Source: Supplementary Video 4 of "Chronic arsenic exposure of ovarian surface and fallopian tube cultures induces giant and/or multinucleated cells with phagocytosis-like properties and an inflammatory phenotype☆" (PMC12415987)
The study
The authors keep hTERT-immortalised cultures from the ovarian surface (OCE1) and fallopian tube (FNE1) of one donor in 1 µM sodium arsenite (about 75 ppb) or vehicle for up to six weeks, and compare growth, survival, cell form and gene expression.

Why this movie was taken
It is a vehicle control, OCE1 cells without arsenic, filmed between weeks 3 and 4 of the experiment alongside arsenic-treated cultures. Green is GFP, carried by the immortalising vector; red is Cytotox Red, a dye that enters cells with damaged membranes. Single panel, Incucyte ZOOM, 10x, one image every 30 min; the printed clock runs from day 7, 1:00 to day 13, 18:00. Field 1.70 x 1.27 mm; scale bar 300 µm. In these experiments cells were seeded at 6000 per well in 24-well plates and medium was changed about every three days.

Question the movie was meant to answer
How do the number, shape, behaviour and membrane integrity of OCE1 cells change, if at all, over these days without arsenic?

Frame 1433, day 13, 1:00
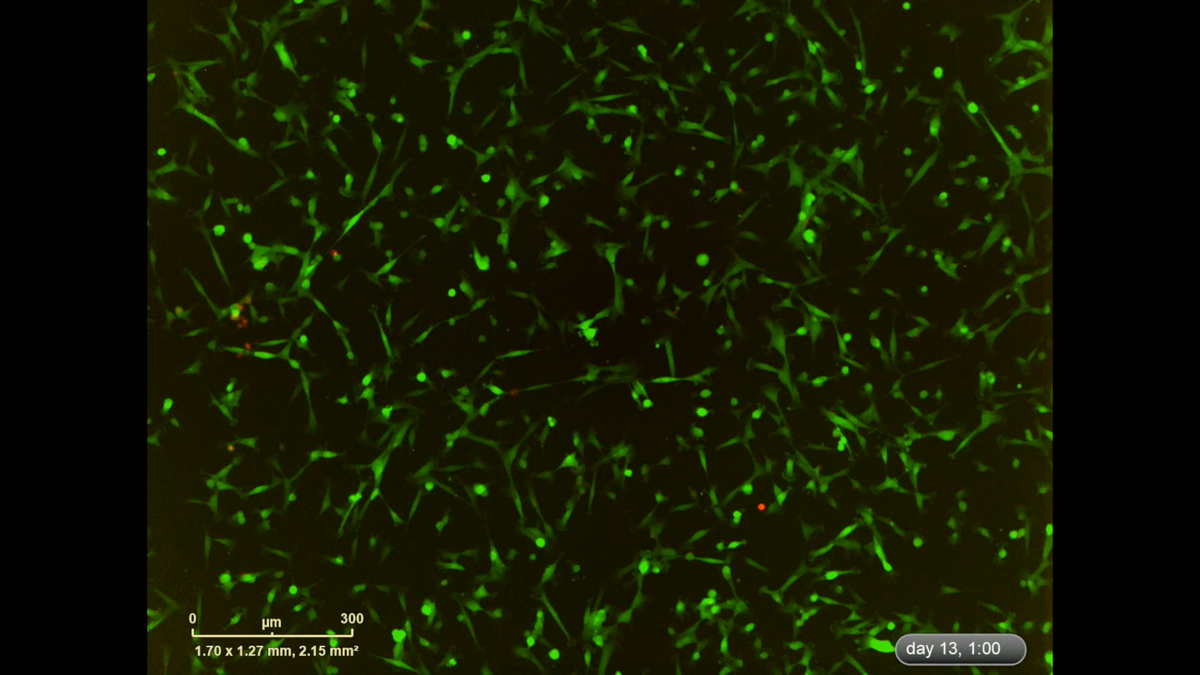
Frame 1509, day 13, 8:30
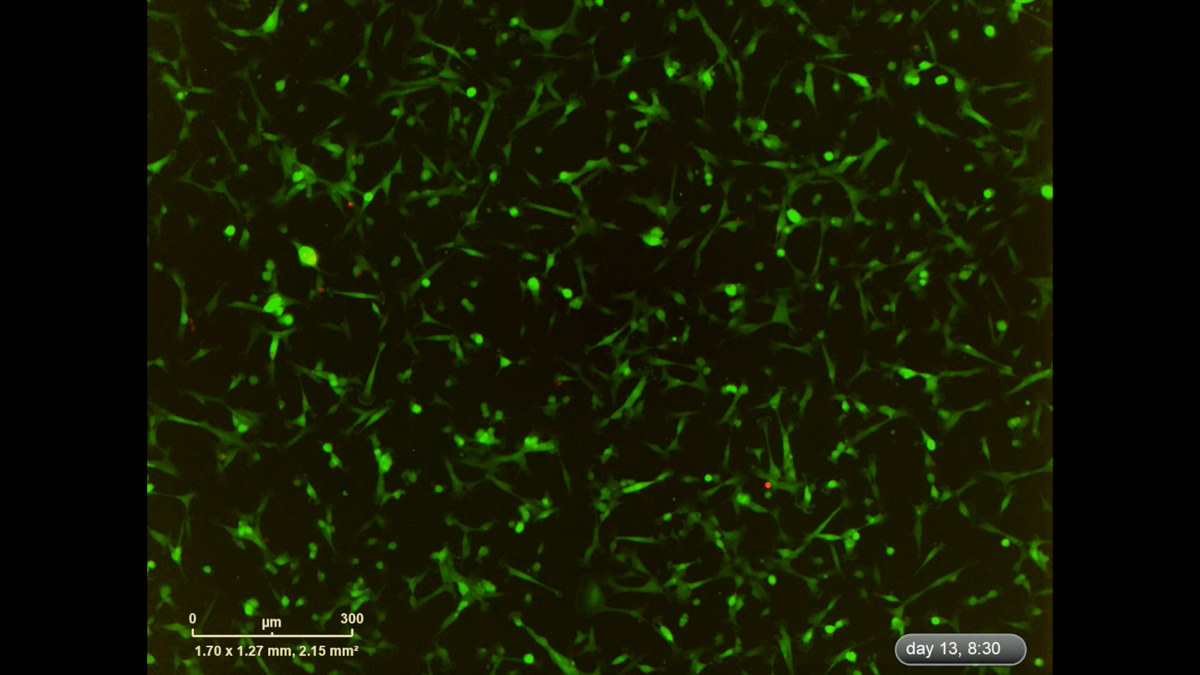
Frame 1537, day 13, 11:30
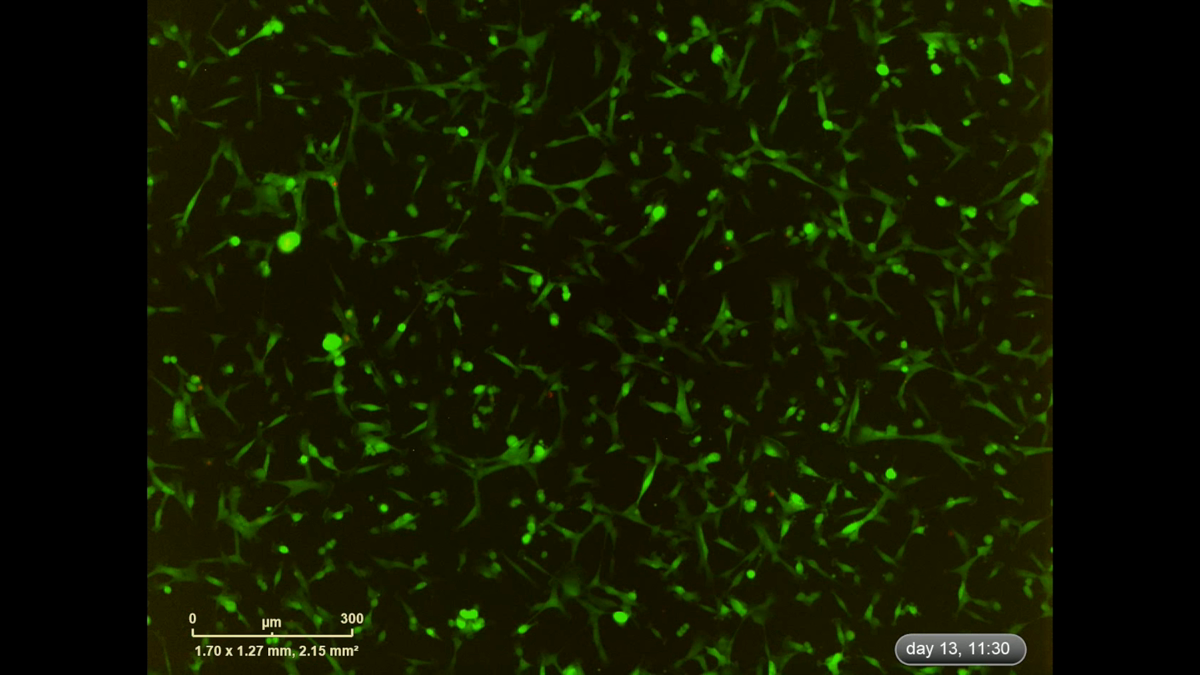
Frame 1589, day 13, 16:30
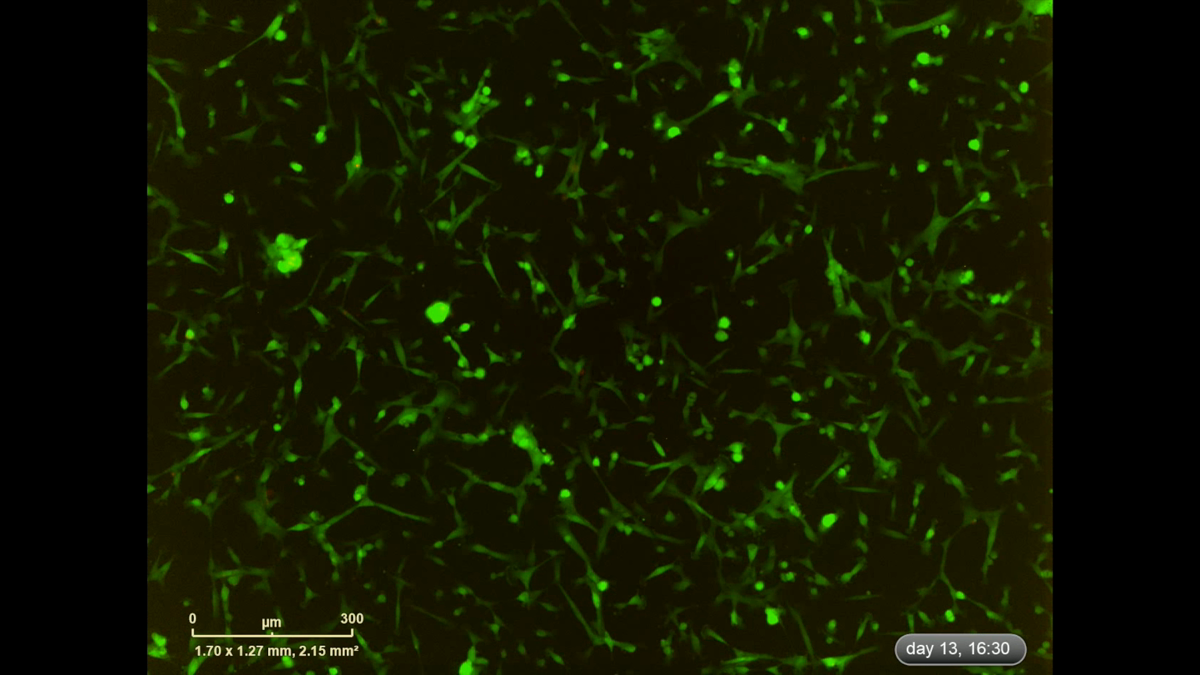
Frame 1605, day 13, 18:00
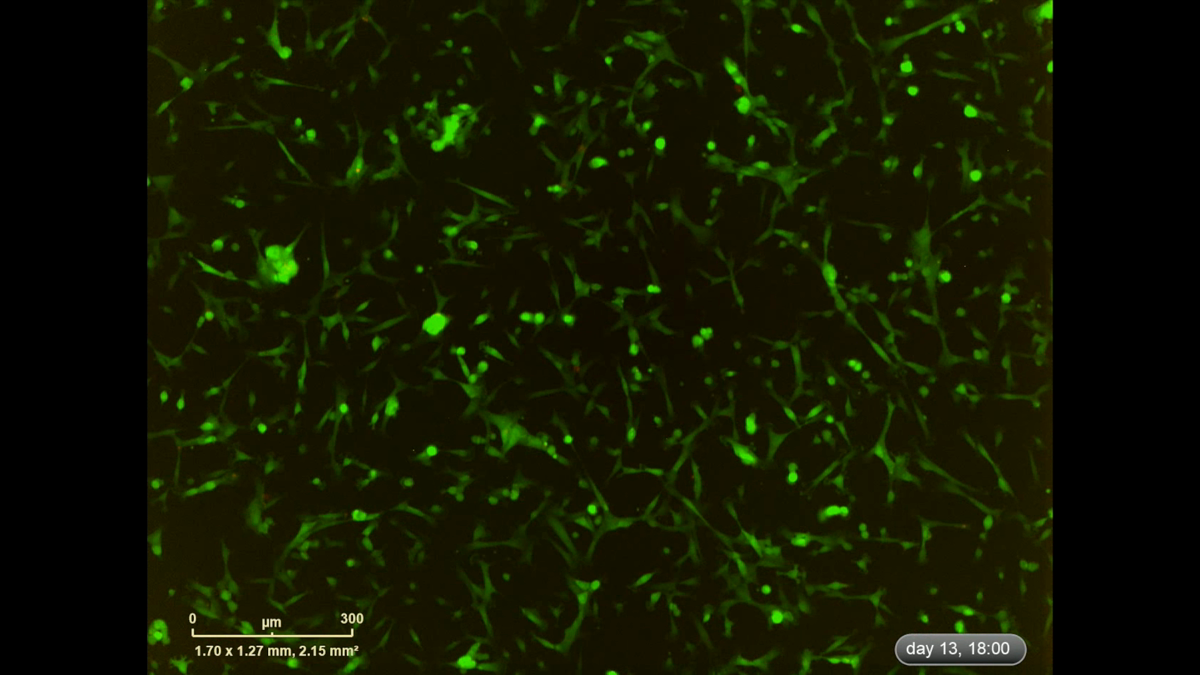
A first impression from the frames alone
Living OCE1 cells close over dead-cell debris, and one rounded body keeps a Cytotox Red signal for about 15 hours while staying GFP-bright. Seen: bright cells crowd onto the remnant around day 13, 2:00-4:30. Part of the debris is left behind, and the rest becomes a body about 40 µm across. Its dye overlap becomes more central, does not weaken by 11:30, and stays in one lobe after clean neighbours join. A comparably bright GFP mass nearby lacks the signal, which argues against spill-over. Retained GFP argues against a leaking host. Known: non-professional phagocytes, including epithelial cells, can engulf dead cells. Inference: this may be efferocytosis or collective enclosure by an ovarian surface line, a behaviour the background does not mention. Wrapping, or simple vertical overlap at 10x, remains possible.

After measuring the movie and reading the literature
Untreated ovarian cells gather over dead-cell debris
In one untreated ovarian-surface culture, one tight group of living-looking cells took dye-stained dead-cell debris within its outline and kept it for hours, but the movie cannot show whether any cell swallowed it.

Whether any cell swallowed debris here is untested: the movie has no depth, membrane or acid marker. What it shows is one case, in one well without arsenic, of a bright group of cells taking stained debris within its outline.

The debris did not die in place. A clump appears already stained between frames 880 and 889 and loses over 90% of its red before the event.

The event is real. After subtracting red expected from GFP brightness, the local share of red inside the body rises from 0.07 at frame 1438 to 0.60 at 1498 and at least 0.96 from 1528 to the end, and its depth from the edge doubles. Contact lasts about 15 hours; full overlap about 7.5. Integrated red holds until about day 13, 15:00, then falls by a third or more; the peak had already halved. An equally bright mass shows almost no excess through frame 1567, so spill-over fails.

Several measurements cut against the first account. The body was already a bright group with a faint red patch before it met the debris. The clean neighbour later takes a small fragment. Of three large interior masses at the end, one is red centrally, one at its rim and one not at all; of six remaining red spots, two lie on bright bodies. Masses compact without detectable debris, mainly when the culture is crowded.

The host is probably several cells: 34-41 um across, later a lobed 51-56 um aggregate. I favour retention by a cluster, with uptake into a member a little less likely than not. That the host is alive is inferred from GFP, which is near display saturation. A macrophage host is less likely, because the vehicle RNA score is low, but identity is open.

The source paper ties engulfment to arsenic giant cells in its text, its circled arsenic videos and its model. The figures I viewed plot no engulfment. This single vehicle event raises a question about that specificity; it does not refute it, as rates were not compared.

There is no independent replicate: Video 2 is the same recording (r=0.9997), Video 6 lacks debris, and arsenic overlaps were not validated. Non-professional cells engulfing dye-permeable corpses is established with proper tests in PMC6796833, and epithelial efferocytosis is long known. What is left as new is one vehicle-control case in this culture: a missing control rather than a discovery.

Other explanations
Uptake and trapping overlap with the main reading, so figures do not sum to 1. (1) Efferocytosis into one or more cells, about 40%: red deepens and stays in one lobe; no depth or acid evidence, body probably not one cell. (2) Debris trapped between or stuck on cells of a density-driven cluster, never internalised, about 45%: masses also form without debris. (3) Chance vertical overlap, about 8%: overlap becomes central and lasts through shape changes; bright objects cover about 1% of the field. (4) Spill-over as the whole signal, under 3%. (5) A dying or dead cluster member supplies part of the red, about 10-15%: the patch present before contact allows this.

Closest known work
Nearest: PMC12415987 (source; passages read): same culture, dye and instrument, engulfment claimed for arsenic giant cells. What is left as new: one debris-retention event by a cluster in the vehicle control. PMC6796833 (opened): live NIH3T3 and L929 cells engulf dead peers, nearly all Sytox Green-positive, with Lamp1 colocalisation; same principle, but fresh corpses, single cells and proper uptake tests. PMC5712531 (passages read): review; epithelial and fibroblast efferocytosis long known. Abstract only: PMC3022573 mammary epithelium, PMC7448217 airway epithelium. My searches on human ovarian surface epithelium gave no other relevant paper.

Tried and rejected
Video 2 as a replicate: rejected, same recording. Spill-over as the whole signal: rejected. Red loss as digestion: rejected, the free clump had already lost over 90% of its red. Cross-movie counts: not used as event counts; Video 6 zero uninformative without debris. Registered body position: not used, field jitter not verified. First tracking script failed, rerun as a check. Field-wide spot count added: most spots are not on bright bodies.

